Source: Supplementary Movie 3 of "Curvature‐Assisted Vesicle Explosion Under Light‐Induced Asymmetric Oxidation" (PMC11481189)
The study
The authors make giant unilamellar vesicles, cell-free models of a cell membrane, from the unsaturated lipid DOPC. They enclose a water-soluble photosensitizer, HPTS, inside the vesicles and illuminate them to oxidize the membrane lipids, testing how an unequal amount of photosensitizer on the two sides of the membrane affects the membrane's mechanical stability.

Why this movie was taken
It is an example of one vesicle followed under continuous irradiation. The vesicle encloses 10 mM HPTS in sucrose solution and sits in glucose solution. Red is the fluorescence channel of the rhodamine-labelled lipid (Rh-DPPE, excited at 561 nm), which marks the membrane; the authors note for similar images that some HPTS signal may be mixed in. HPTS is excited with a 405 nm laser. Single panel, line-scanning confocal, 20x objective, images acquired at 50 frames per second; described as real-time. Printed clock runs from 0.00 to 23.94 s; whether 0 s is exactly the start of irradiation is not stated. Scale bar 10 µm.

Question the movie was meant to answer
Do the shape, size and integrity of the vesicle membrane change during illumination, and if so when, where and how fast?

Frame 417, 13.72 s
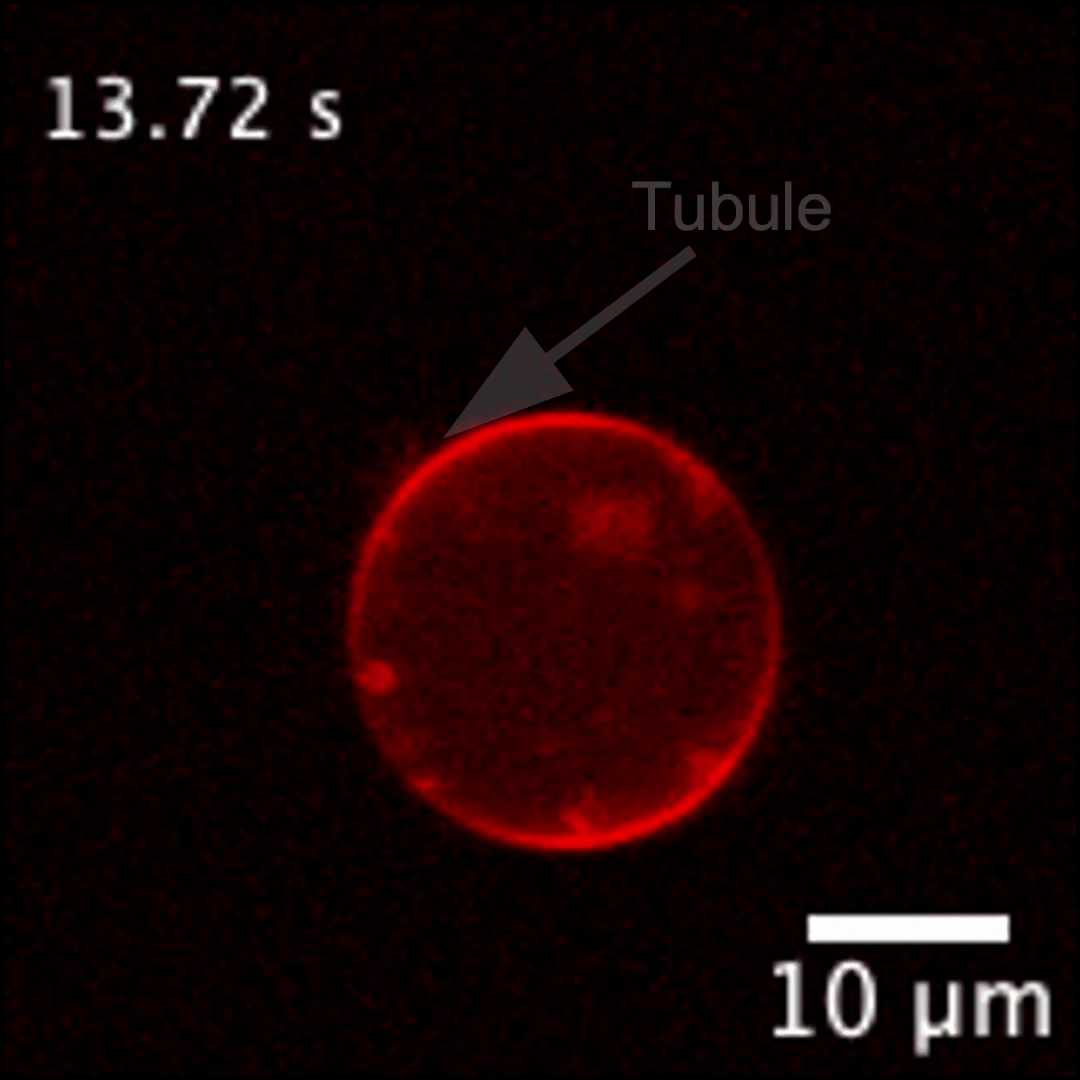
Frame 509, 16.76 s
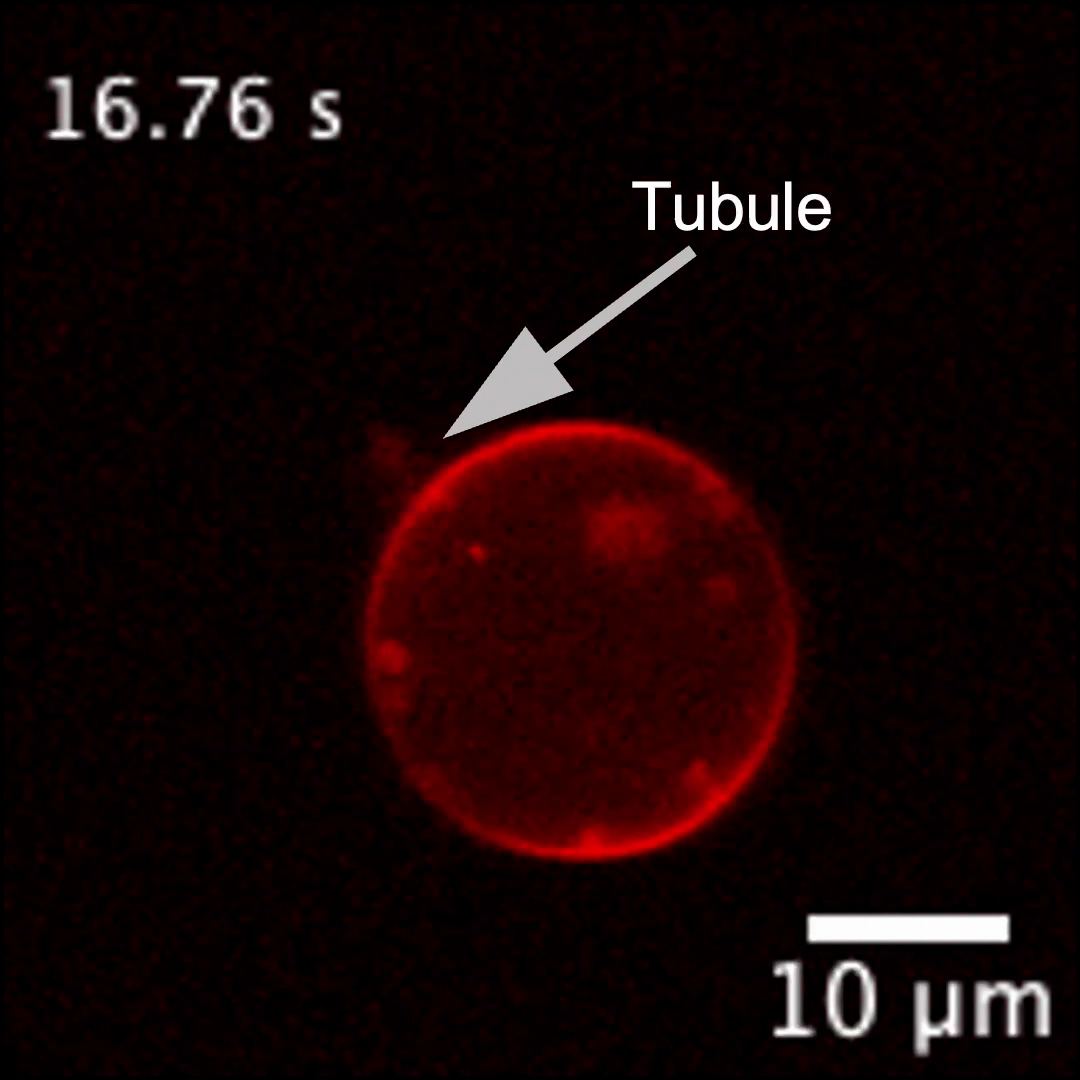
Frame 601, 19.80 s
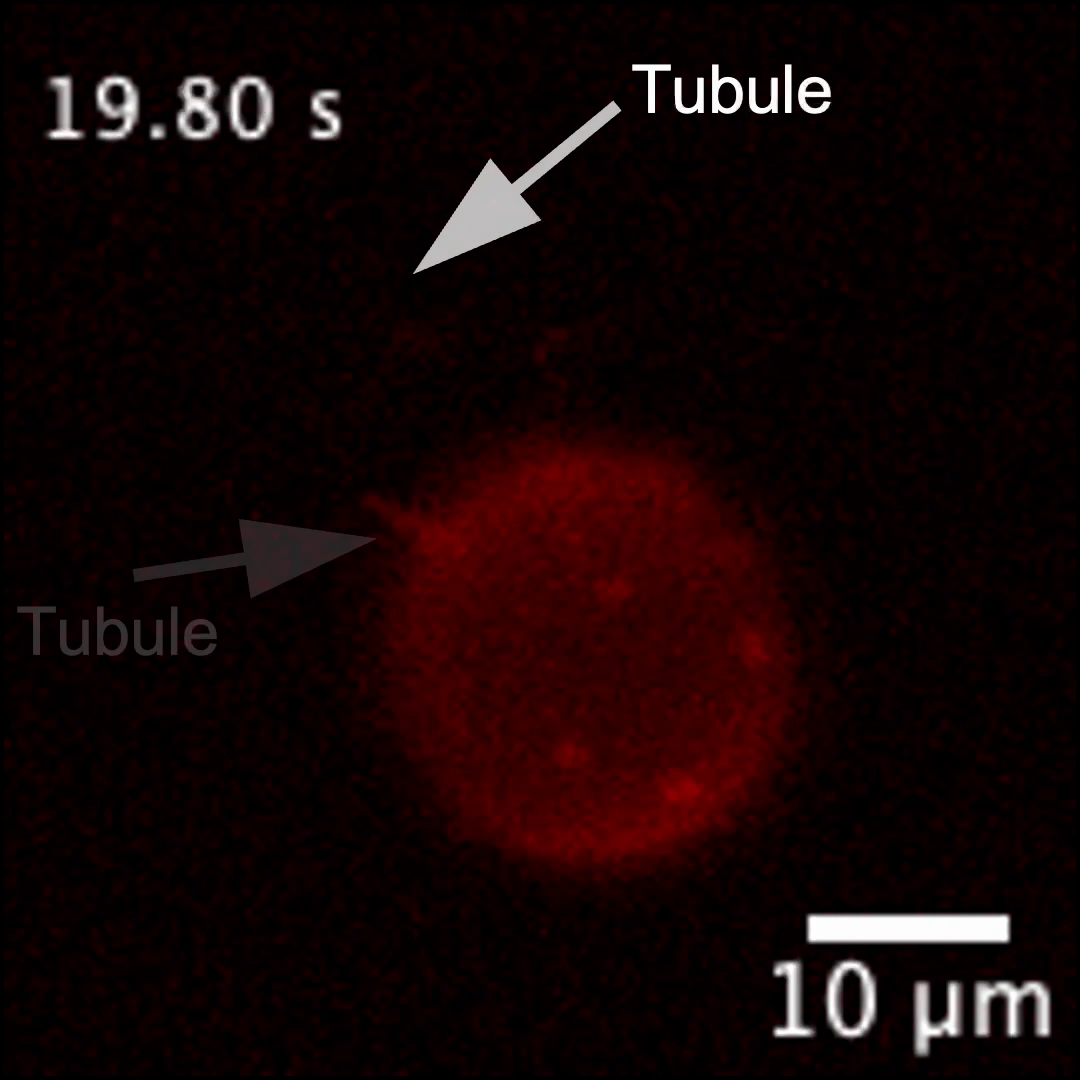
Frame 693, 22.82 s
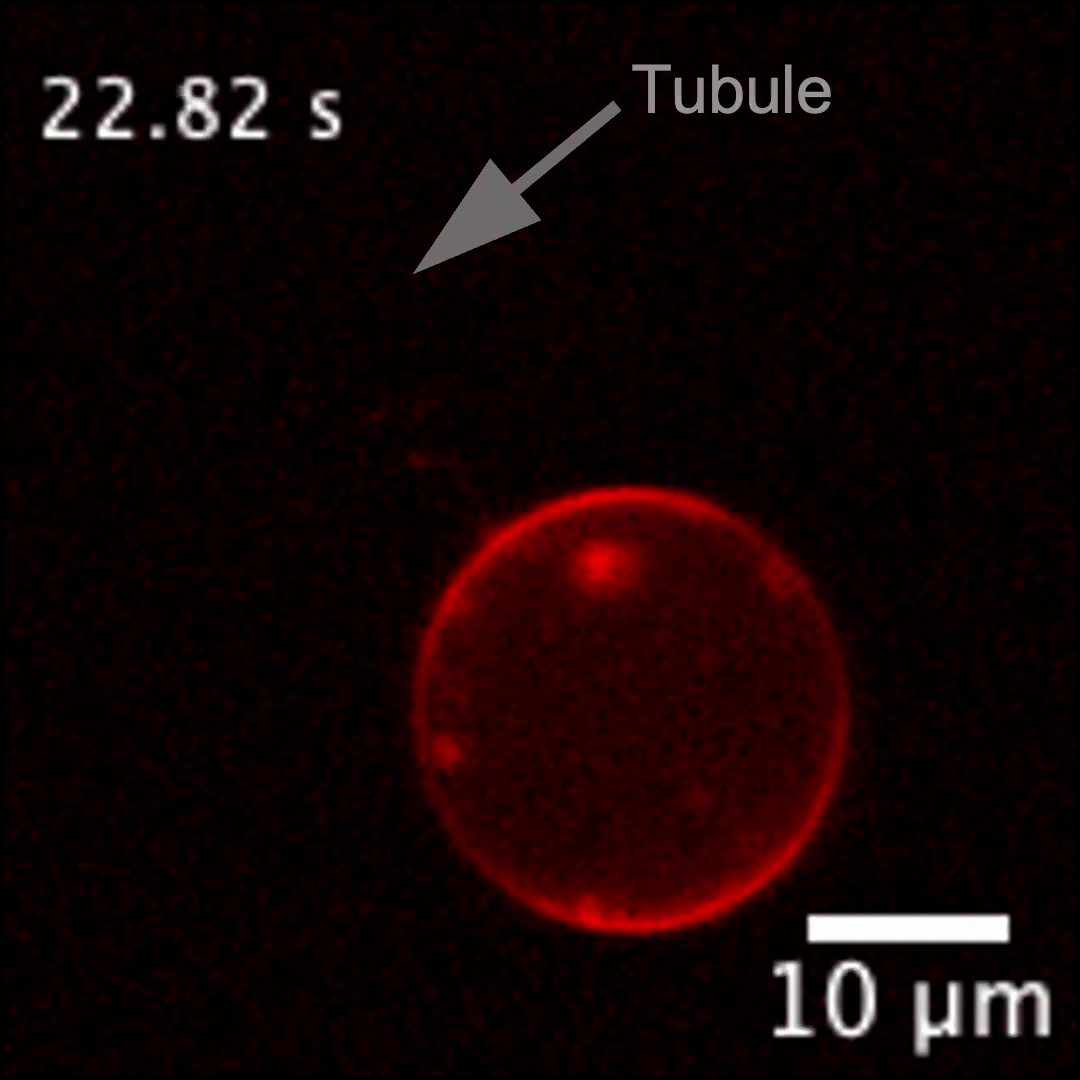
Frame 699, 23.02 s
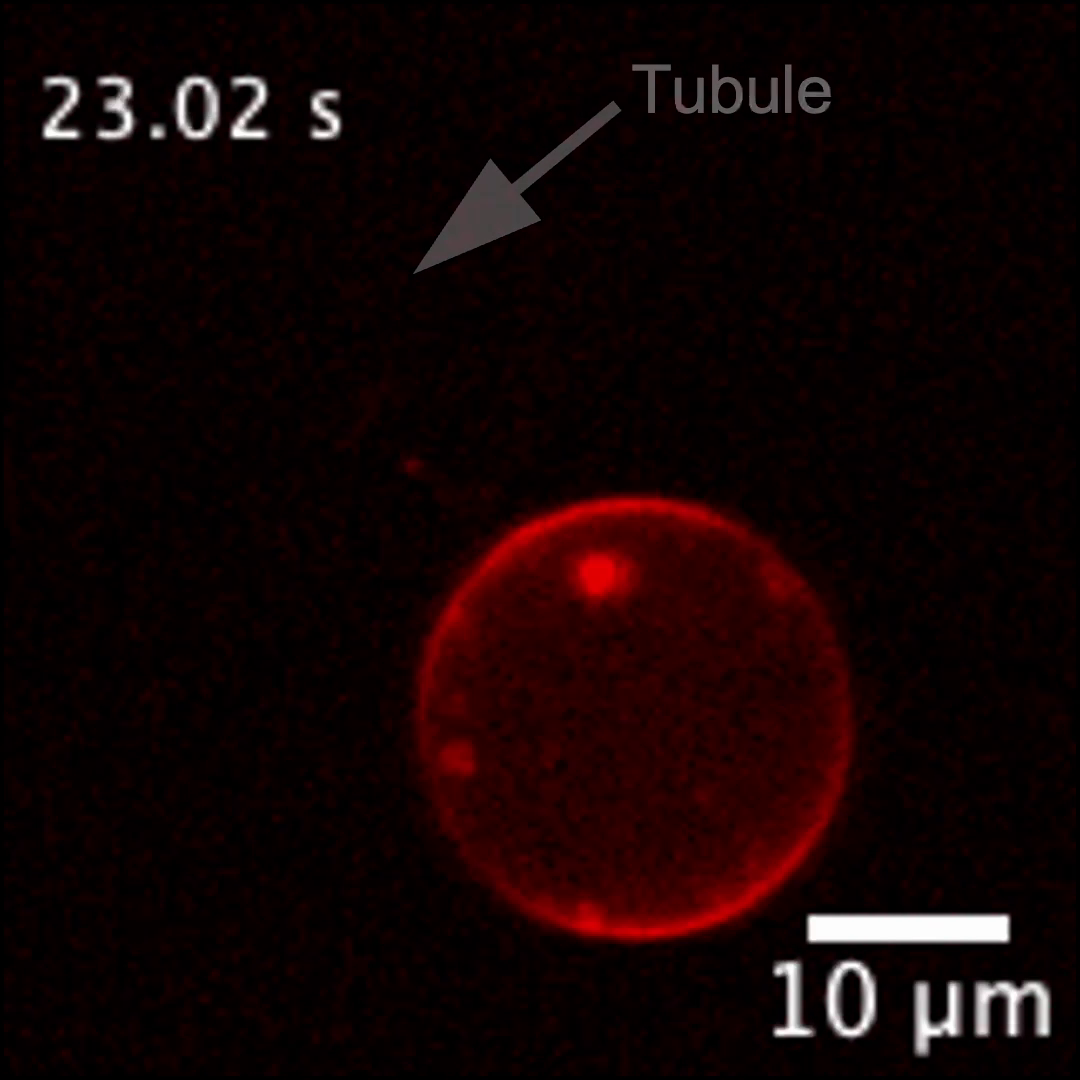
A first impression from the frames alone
Membrane tubules grow outward although the photosensitizer is enclosed inside. Seen: a faint Rh-DPPE fringe rises outside the contour from about 12.7 s and persists. A rooted stub and a wavy thread are recognisable from about 18.8 s, and no comparable inward tube is seen to grow. Known: hydroperoxidized lipids take up more area, so stronger oxidation of the inner leaflet alone should favour inward bending. Inference: the outer leaflet has gained relative area. Singlet oxygen may cross the bilayer, peroxidized lipids may redistribute, HPTS or its products may bind or unbind differently on the two faces, or inner-leaflet lipids may be lost to the lumen.

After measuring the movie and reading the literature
Vesicle tubes point the wrong way for theory
In two of two artificial membrane bubbles filmed long enough, with a light-activated oxidant sealed inside, thin membrane tubes were seen outside the bubble, although the authors' own equations, in which the inner layer oxidizes faster, imply a membrane that prefers to bend inward; why is untested.

No movie has the sensitizer outside, on both sides or absent, so the cause of tubule direction cannot be tested here. What can be tested is the observation, and it holds: tubules lie outside in 2 of 2 vesicles filmed long enough (S3 and S2); S1 stops at 4.0 s.

In S3 a fringe appears on one flank at 12.9-13.3 s. One 30° sector climbs to 17-18 SD above baseline, its neighbour follows, and four others show no trend. The contour stays sharp, so defocus is not the cause. The fringe becomes a coil by about 15-17 s.

The first reader's picture needs refining. The wavy thread, about 14-15 µm long, enters the plane already formed when focus returns, and drifts 2.6 µm away from the vesicle over 62 frames; it looks shed rather than rooted. A separate rooted stub fragments by about frame 640. An equal thread pasted into the lumen is detected, and none is present in the focal slice at 577, 645 and 661. In the other 13 frames tested, lumenal clumps prevent that claim. "No inward tube" is therefore a weak negative from one vesicle.

In S3 the equator widens by about 2% and elongates slightly before onset, and both relax at 13.0-13.5 s as the fringe rises. This suggests slack membrane being drawn into tubules. Against it, S2 shows no drop, and the S3 radius rises again late without a new tubule.

The paper reports the tubules and credits spontaneous curvature. Its equations, with conical oxidized lipid formed faster in the inner leaflet, give a negative value for enclosed HPTS; only the magnitude is plotted, and in the passages read direction is not discussed. Its control figure scores rupture, not direction. The tension between tubule direction and model sign is my inference.

It does not follow that oxidation enlarged the outer leaflet. Light-driven area gain with the same sugars buds outward without oxidation (PMC6096984, the nearest paper opened), though with larger buds and also in symmetric glucose. I favour symmetric area gain plus an outward bias of other origin (about 45%), over true outer-leaflet gain (about 28%) and unfolding of pre-existing lipid (about 20%). With the sensitizer outside, outer-leaflet expansion has been proposed to drive vesicle division (PMC8323123); the enclosed case is the mirror image. Two papers likely to have addressed direction could not be opened, so little is claimed as new. The deciding test is direction with HPTS inside, outside and both, in matched sugars.

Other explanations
1. Outer leaflet gains relative area through oxidation chemistry (first reader; e.g. inner-leaflet products lost to the lumen), about 28%. For: outward in 2 of 2. Against: no leaflet assay, no reversed-asymmetry movie; direction alone cannot separate it from a background bias.
2. Pre-existing external lipid or tethers from the emulsion method unfold, about 20%. For: both vesicles hold lipid clumps from the first frame (a check for S2; S3 frame 1); thread enters the plane fully formed. Against: no fringe in the focal slice in the baseline before 12.9 s; out-of-plane material and early frames hidden by HPTS glare are not excluded.
3. Negative spontaneous curvature as modelled, outward tubes incidental or inward ones missed, about 7%. Against: none as bright in plane in 3 usable frames, a weak negative.
4. Defocus or display artefact: rejected; single flank, sharp contour.

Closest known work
Nearest opened: PMC6096984 (passages). Light increases membrane area with an azobenzene switch and buds form outward with sucrose in / glucose out. Same sugars and direction; differs in no oxidation, no enclosed sensitizer, micrometre buds.
PMC8323123 (passages): chlorin e6 added outside; outer-leaflet peroxidation argued to raise spontaneous curvature and drive division of deflated DOPC vesicles. Mirror image of this case.
PMC11481189 (source, most of the text): same movies; tubules reported, direction versus sign of Hs not discussed in what I read.
PMC10598287 (search listing only): lysolipid in the outer leaflet causes budding.
PMC2785014 (Heuvingh and Bonneau 2009) and PMC6401011 (Bour 2019): not in the open collection. Sankhagowit 2014: reference list only. These may already report direction.
Left as new: only the mismatch of outward tubules, 2 of 2, with the sign of the published model for an enclosed sensitizer.

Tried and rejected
Whole-quadrant fringe measure too noisy for onset; replaced by 30° sectors. First ridge detector failed its positive control and its negative was discarded; the oriented filter passed, but is usable in only 3 of 16 frames tested. Thread-to-contour brightness ratio 0.50-0.62 not turned into a tube radius: slice thickness and display linearity unknown. Radius drop as a literal 3% area loss rejected: a slack vesicle flattening under gravity changes equatorial radius with little area change, S2 shows no drop, and S3 radius rises again late. Early radius fall (frames 3-185) ignored: HPTS glare saturates the image.

